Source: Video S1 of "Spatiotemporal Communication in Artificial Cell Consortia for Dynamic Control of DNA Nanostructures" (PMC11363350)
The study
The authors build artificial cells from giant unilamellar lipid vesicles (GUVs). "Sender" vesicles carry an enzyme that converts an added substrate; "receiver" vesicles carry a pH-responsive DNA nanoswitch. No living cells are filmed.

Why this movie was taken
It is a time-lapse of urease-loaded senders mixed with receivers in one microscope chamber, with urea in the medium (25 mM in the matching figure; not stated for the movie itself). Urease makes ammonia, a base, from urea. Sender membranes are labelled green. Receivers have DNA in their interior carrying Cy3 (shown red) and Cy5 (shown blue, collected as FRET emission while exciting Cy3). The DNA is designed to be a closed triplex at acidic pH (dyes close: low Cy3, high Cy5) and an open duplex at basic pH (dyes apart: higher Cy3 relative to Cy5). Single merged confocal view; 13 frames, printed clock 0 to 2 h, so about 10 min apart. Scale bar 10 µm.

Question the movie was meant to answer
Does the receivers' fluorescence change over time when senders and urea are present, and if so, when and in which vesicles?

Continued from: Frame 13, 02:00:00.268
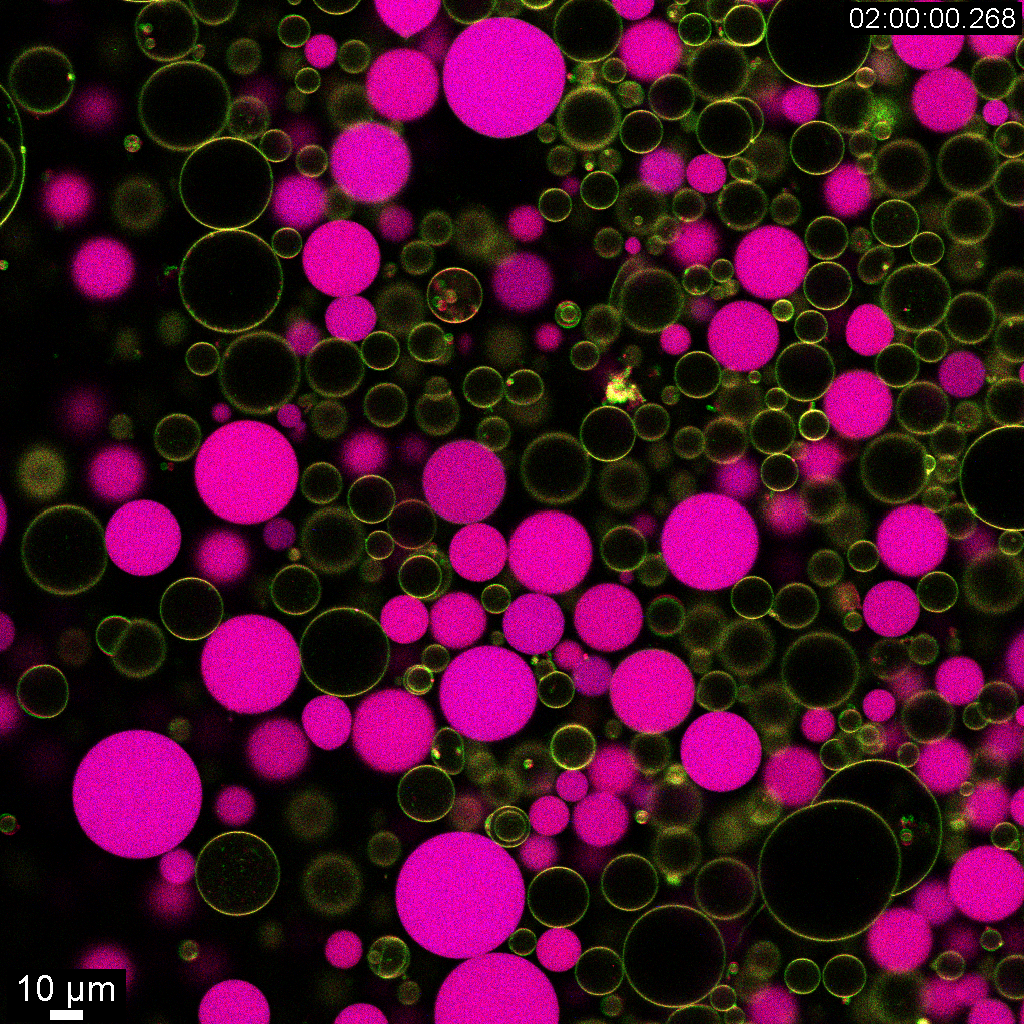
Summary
Two vesicle populations communicate through a small diffusible base. Urease in senders should convert urea to ammonia, which crosses both membranes, takes up protons in receivers and opens their DNA triplex, separating Cy3 from Cy5. The movie shows only the last step; enzyme activity, ammonia and pH are inferred.

From 0:00 to 0:50 the switch stays mostly closed: FRET emission dominates Cy3 in receivers, whether or not they touch senders. Meanwhile the vesicles settle and small senders accumulate in the focal plane. A faint Cy3 rise, about 6%, appears in nearly all trackable receivers by 1:00. Cy3 then climbs to nearly three times its 1:00 level by 1:20 and overtakes FRET emission, which falls by about a fifth. The balance changes little from there to 2:00, so the switch stays open without visible reversal. The long lag followed by a fast change probably reflects buffering that must be exhausted before lumens cross the transition pH; urease vesicles elsewhere behave as a similar pH clock, synchronized by fast ammonia transport (PMC9007528). Receivers keep their DNA inside against dark medium, so the message crossed membranes without general leakage.

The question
Yes: receiver fluorescence changes in every trackable receiver, almost entirely between 1:00 and 1:20, and not in sender lumens or rims. The 1:00 frame shows the first slight shift, 1:10 shows the transition under way, 1:20 shows it nearly complete, and 2:00 shows it held. At 1:10 receivers in the sender-rich region are about half-way and those where senders are sparse about a quarter; progress follows local sender density, while contact with a sender adds little.

The movie answers when and where clearly. It answers the cause only partly, because no chamber lacks urea or urease. In a companion movie, acid-making senders drive receivers the opposite way, losing Cy3 within minutes, which supports reading the change as a pH response but does not replace those controls. Opening is read mainly from the Cy3 rise; substantial FRET-channel signal remains, from incomplete opening or bleed-through, so the open fraction is unknown.

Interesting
1. Receivers keep individual dye balances before and after switching; FRET-rich ones at the start remain less Cy3-rich at 2:00. This could reflect unequal DNA loading, dye labelling or internal pH. The persistence is clear, the cause uncertain. Calibrating single receivers in buffers of known pH, with an independent pH dye, would separate these.

2. DNA-bearing clumps lose DNA signal after receivers switch: by 1:30 the one beside the right-hand receiver has largely faded, and by 2:00 the central one retains mainly lipid signal. Alkalinization may release exposed DNA from lipid. Confidence is moderate, since clumps can turn or leave focus. Adding base without urease while collecting z-stacks would test it.

3. Some membranes remodel: between 0:20 and 1:00 the large compartmented sender's main lumen rounds up while its side pocket bulges, and late in the movie one receiver draws out a point. Other shape changes are passing; a sender that is egg-shaped at 1:00 is round again at 1:10. Receivers mostly stay near round, so general osmotic deflation is not supported, and crowding, adhesion or refocusing could explain these cases. Confidence in any cause is low. Z-stacks with and without urea, in sealed and osmotically matched chambers, would help.

